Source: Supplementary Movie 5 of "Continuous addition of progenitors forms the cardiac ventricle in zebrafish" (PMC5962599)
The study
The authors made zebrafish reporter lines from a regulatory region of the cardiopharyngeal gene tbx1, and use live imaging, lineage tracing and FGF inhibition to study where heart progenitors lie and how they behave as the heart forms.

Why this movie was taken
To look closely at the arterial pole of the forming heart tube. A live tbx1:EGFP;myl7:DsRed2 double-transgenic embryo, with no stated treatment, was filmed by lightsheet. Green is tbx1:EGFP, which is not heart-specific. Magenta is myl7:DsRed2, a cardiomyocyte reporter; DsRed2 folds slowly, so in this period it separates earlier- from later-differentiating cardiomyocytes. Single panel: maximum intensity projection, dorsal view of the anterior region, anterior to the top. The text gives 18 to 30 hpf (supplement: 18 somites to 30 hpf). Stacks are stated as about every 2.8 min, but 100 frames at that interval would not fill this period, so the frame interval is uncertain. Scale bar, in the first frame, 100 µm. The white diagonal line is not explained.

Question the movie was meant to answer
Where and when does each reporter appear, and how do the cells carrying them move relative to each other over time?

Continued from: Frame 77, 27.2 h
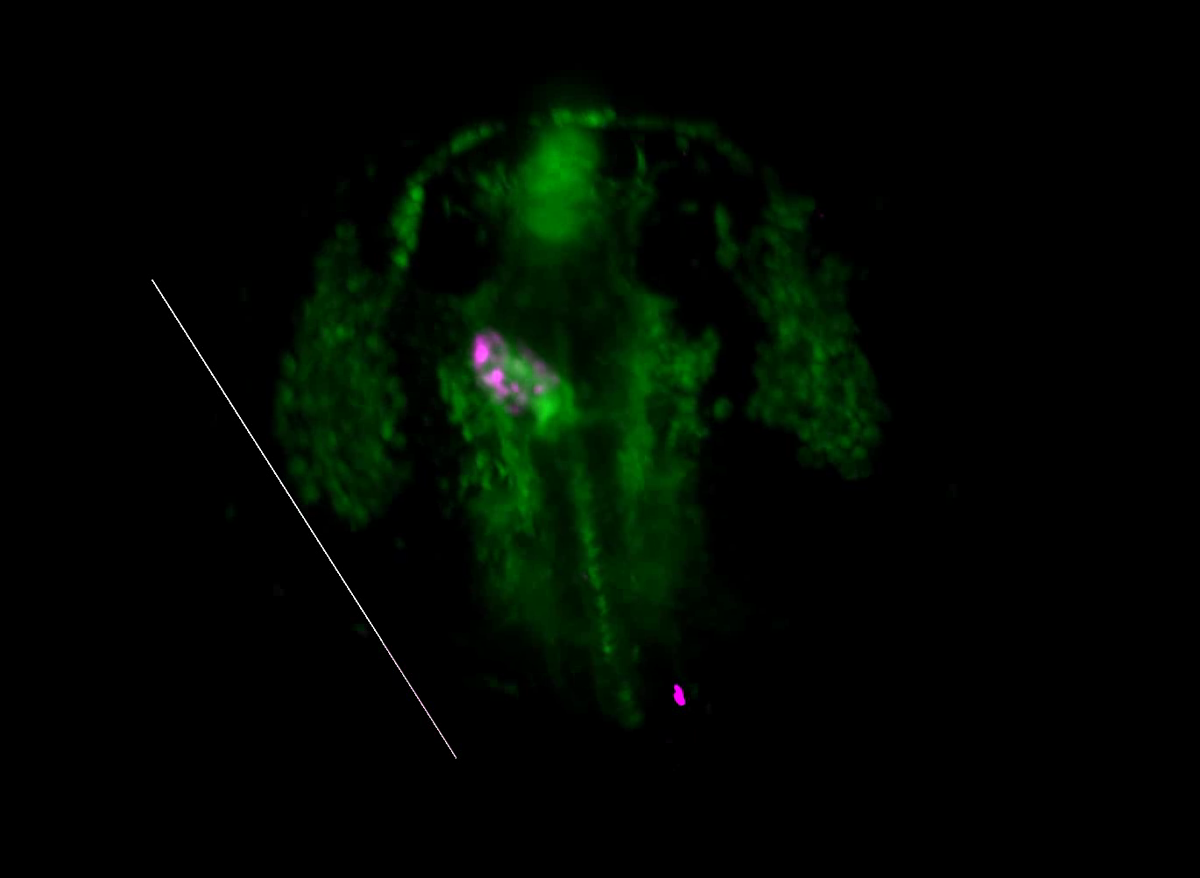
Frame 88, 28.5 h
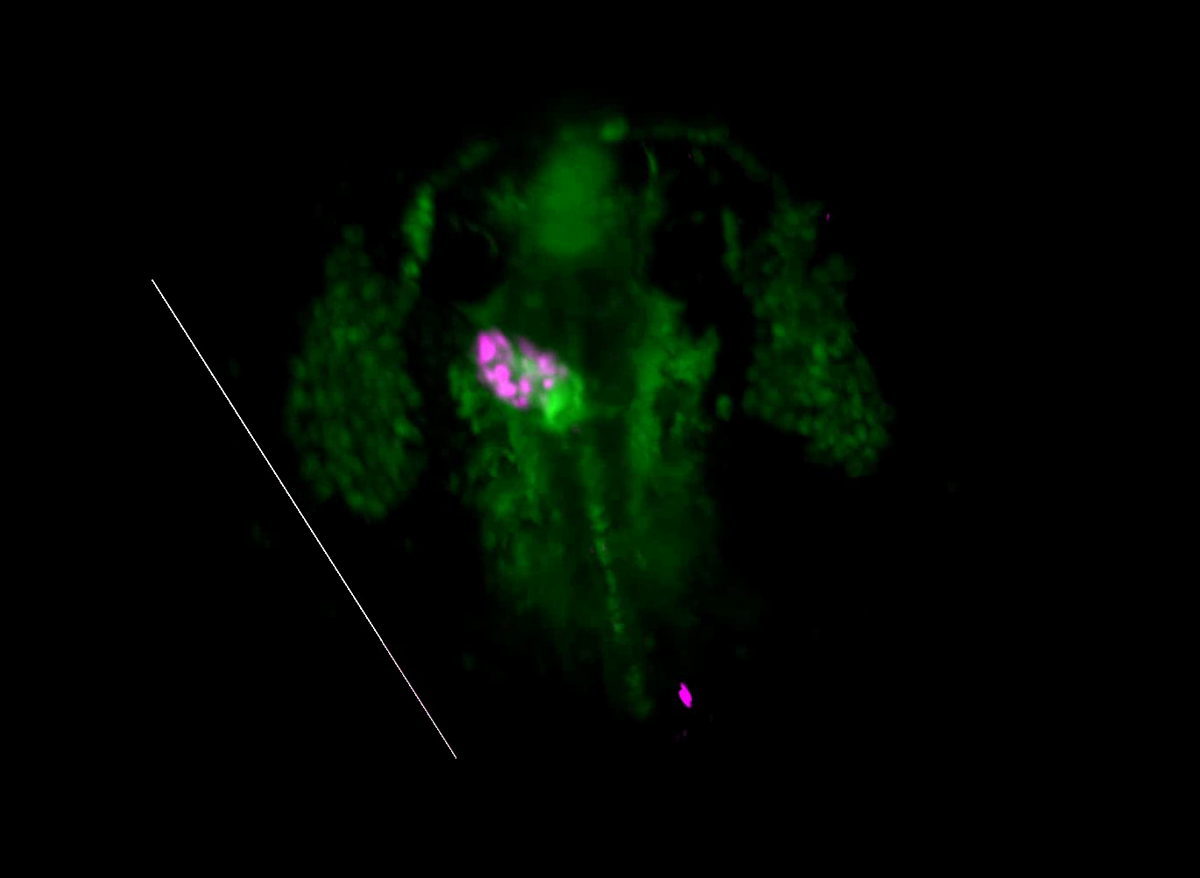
The arterial pole of the heart tube becomes more conspicuous while the existing cardiomyocytes keep accumulating mature myl7:DsRed2. The compact tbx1:EGFP-rich cap brightens by about another 15–20% while EGFP in the pharyngeal bands stays level, and it resolves into a bright core with a thinner EGFP-positive rim around it. More reporter cells gathering at the pole would explain this, but reporter accumulating in the same cells, or tissue moving into clearer view, could too. The rim could be a layer of progenitors or pericardial mesoderm around the tube end; projection cannot say.

The ring at the presumed venous end strengthens around its darker centre. The patches along both walls brighten and begin to merge, with the weaker ones near the midline catching up. That gradual rise in place again fits DsRed2 maturation better than cells migrating along the tube.

The cap still has much less DsRed2 than the tube, but the border is not fixed. From about 27.6 h the weak edge of DsRed2 moves roughly 10 µm into its inner side, and a new cell-sized patch lights up beside the core. Cells at the border are therefore probably beginning to mature as cardiomyocytes, although blur from neighbouring patches may contribute.

The tube pivots only a few degrees more before about 28.2 h, so jogging has probably slowed. After that, the head, presumed hatching gland and axis shift together as the embryo moves or tilts, so small displacements of the heart cannot be read as migration.

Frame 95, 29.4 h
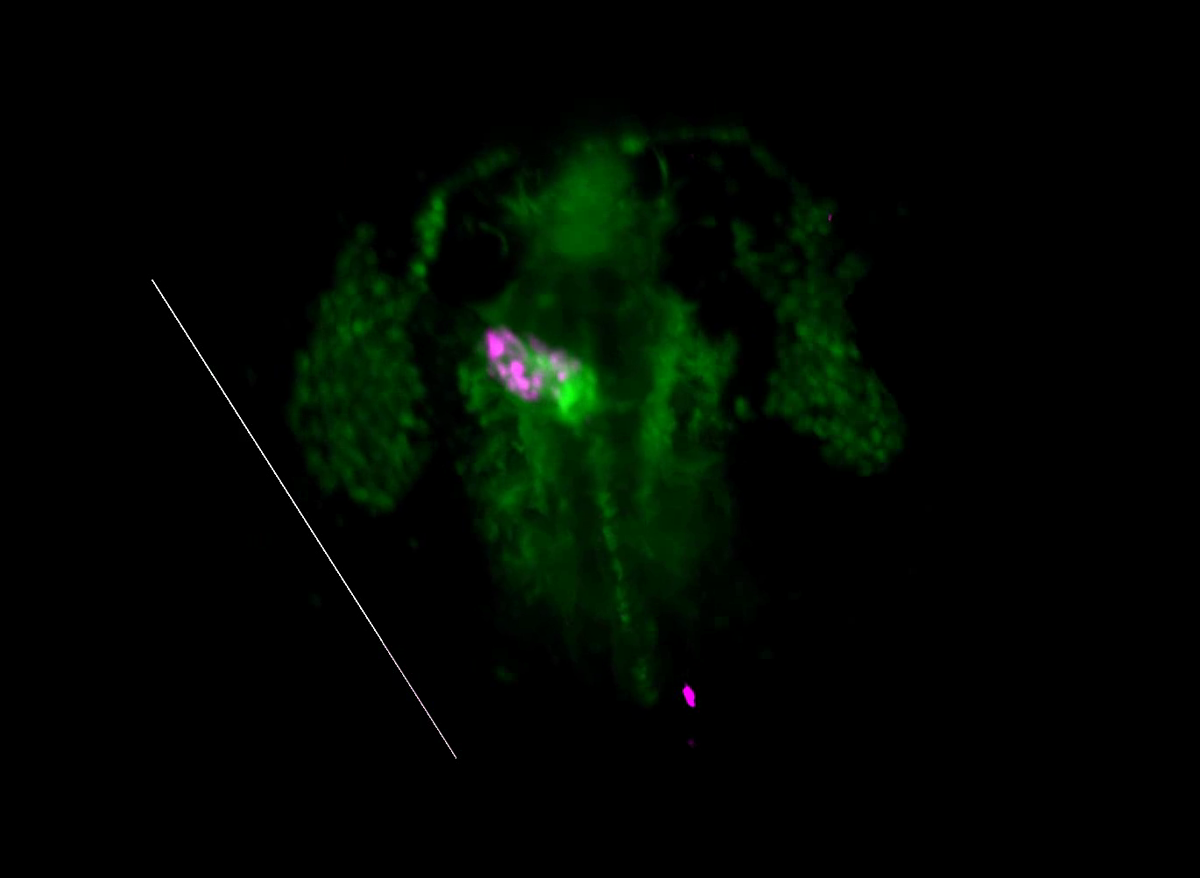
The heart tube keeps its two-part organisation, with older cardiomyocytes toward the venous end and a late-differentiating population at the arterial pole. myl7:DsRed2 still marks a ring around the presumed lumen, while the compact tbx1:EGFP-rich cap carries only a weak signal, roughly a fifth or less of the tube's average. Where the domains meet, small DsRed2 patches overlap EGFP in projection. They may be cells of intermediate age carrying both reporters, or separate cells at different depths. The DsRed2 border makes no clear further advance in this interval, so most cap cells have probably differentiated too recently for the protein to mature, or have not yet differentiated.

The tube shifts rightward and looks slightly flatter, but the head and right pharyngeal band move with it while the trunk axis appears shorter. Whole-embryo tilting therefore explains this better than looping or active migration.

Across the movie so far, the rising EGFP at the arterial pole and the delayed DsRed2 there fit later addition of tbx1-reporter cells, but no individual cell can be followed entering the tube.

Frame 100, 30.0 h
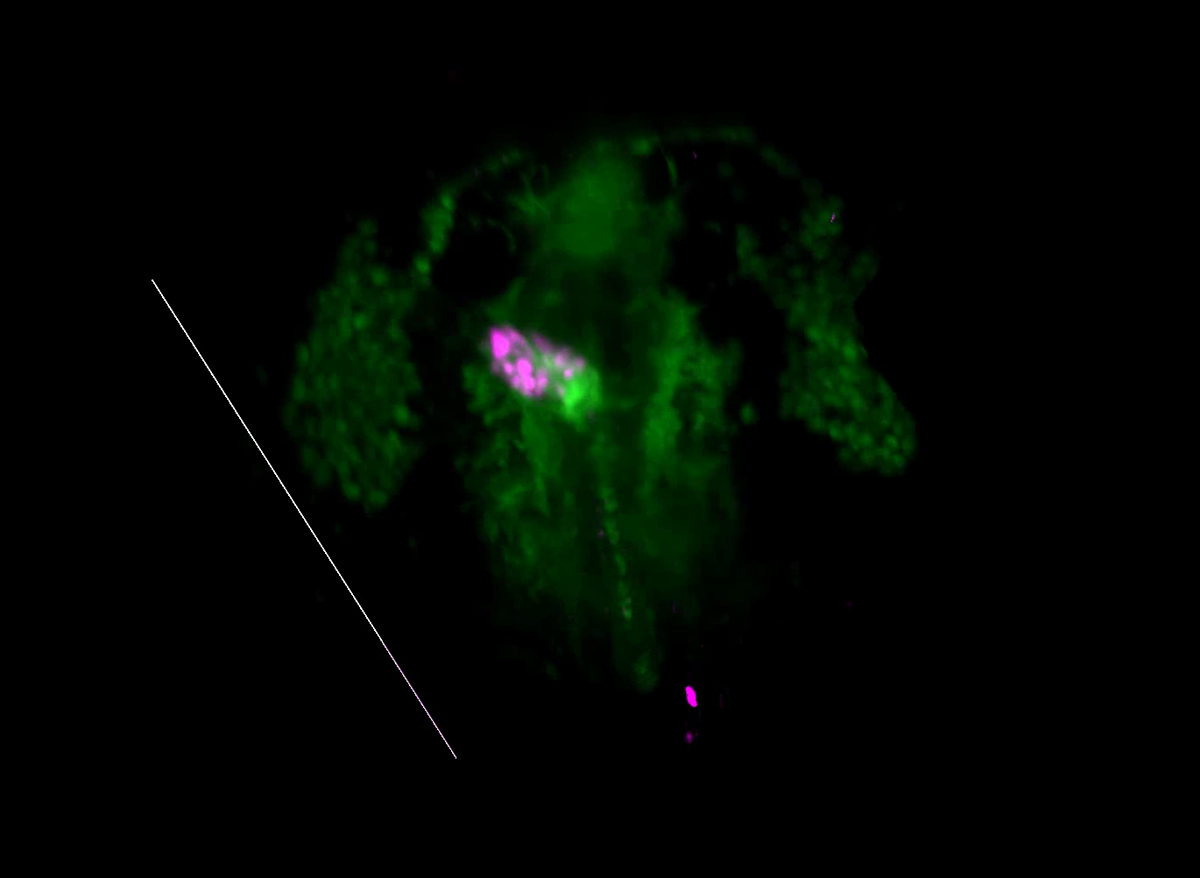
The heart tube holds its two-part organisation to the end of the movie, with no visible looping, elongation or cell entry; from end to end it stays about 110 µm long. myl7:DsRed2 still marks older cardiomyocytes around the presumed venous lumen and fades in patches toward the arterial pole, where the tbx1:EGFP-rich cap persists. Its patches look slightly fuller and more joined, but that is within frame-to-frame intensity variation, so it cannot be claimed as new differentiation.

At about 29.5 h DsRed2 brightens for a single frame along with the background, so this is a display change. It is still informative, because the cap then shows weak DsRed2 above the level in the pharyngeal bands relative to their EGFP. The cap therefore probably contains a little mature DsRed2, although blur from the bright tube could add to it, and it remains far behind the rest of the wall.

The tube drifts slightly rightward while the presumed hatching-gland sheets move apart and the axis shortens, so embryo tilt or growth explains this better than cardiac migration. The final pattern fits late-differentiating tbx1-reporter cells at the arterial pole; proving their recruitment needs lineage tracing.

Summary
The zebrafish heart forms from paired mesodermal fields that fuse into a tube, with later-differentiating cells added at its poles. From 18 h, tbx1:EGFP marks pharyngeal bands, an anterior midline mass and presumed hatching gland, which spreads over the yolk until about 22 h. At 20.9 h, an EGFP bridge between the bands brightens and begins to arch. It bows forward by 22.5 h and becomes an oblique, left-leaning tube by 24.1 h, consistent with heart-field fusion and jogging, although endoderm may contribute to the signal.

myl7:DsRed2 appears at about 23.2 h in three faint spots along the nascent tube and strengthens fastest at the left, presumed venous end. The spots largely keep their spacing, so protein maturing in resident cardiomyocytes explains this better than migration. Meanwhile the tube pivots forward about its midline end and lengthens from about 88 µm at 24.1 h to about 110 µm at 28.2 h. Over 23–29 h the arterial pole becomes an EGFP-bright cap, rising nearly twofold while the pharyngeal bands stay level. By 28.5 h, DsRed2 rings a presumed lumen, and its weak edge has moved about 10 µm into the cap. This arrangement persists to 30 h, when small displacements mostly reflect whole-embryo movement.

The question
The movie answers this partly. It clearly shows where and when: EGFP is widespread from 18 h, before visible DsRed2, which enters the heart at about 23.2 h (still faint at 24.1 h). By 28.5–30.0 h, DsRed2 is concentrated toward the venous end, while EGFP-rich cells with weak DsRed2 adjoin it at the arterial pole.

Relative movement is less clear. The EGFP bridge reshapes between 20.9 and 24.1 h, then both domains pivot together. Their border is nearly steady except for the small DsRed2 advance at about 27.6–28.2 h, which is better read as maturation than movement. The pattern supports later differentiation of arterial-pole tbx1-reporter cells. No individual cell can be followed entering the tube, and projection cannot resolve co-expression. The uncertain frame interval also makes these times approximate.

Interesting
First, EGFP rises at the arterial cap while it stays roughly level at the venous end, where DsRed2 merely comes to dominate the picture. Progenitors may be gathering at the arterial pole. A review describes tbx1-reporter lightsheet imaging as showing progenitors streaming from both sides into the ventricle and outflow region as the tube elongates (PMC7916704). Confidence in the rise is high, but in its cause low, because reporter build-up per cell or a change in depth would look the same. Cell counts in optical sections and photoconversion of cap neighbours would test it.

Second, DsRed2 emerges in cell-sized patches that later partly merge. Neighbouring cardiomyocytes may differentiate asynchronously, or the transgene may be mosaic. The patchiness is clear but its cause is not. Comparing a fast-folding myl7 reporter with endogenous myl7 RNA would separate these. The same comparison could reveal late cells at the venous pole, which earlier reporter work found to differentiate late as well (PMC7916704) but which this projection does not resolve.

Third, the presumed hatching gland spreads, loosens and largely stops by 22.5 h, leaving stray cells near the right pharyngeal band. This could reflect weakly adherent collective migration followed by settling. Confidence is moderate for the movement and lower for the identity and mechanism. Hatching-gland markers, yolk landmarks to measure stretching, and cadherin perturbation would test it.

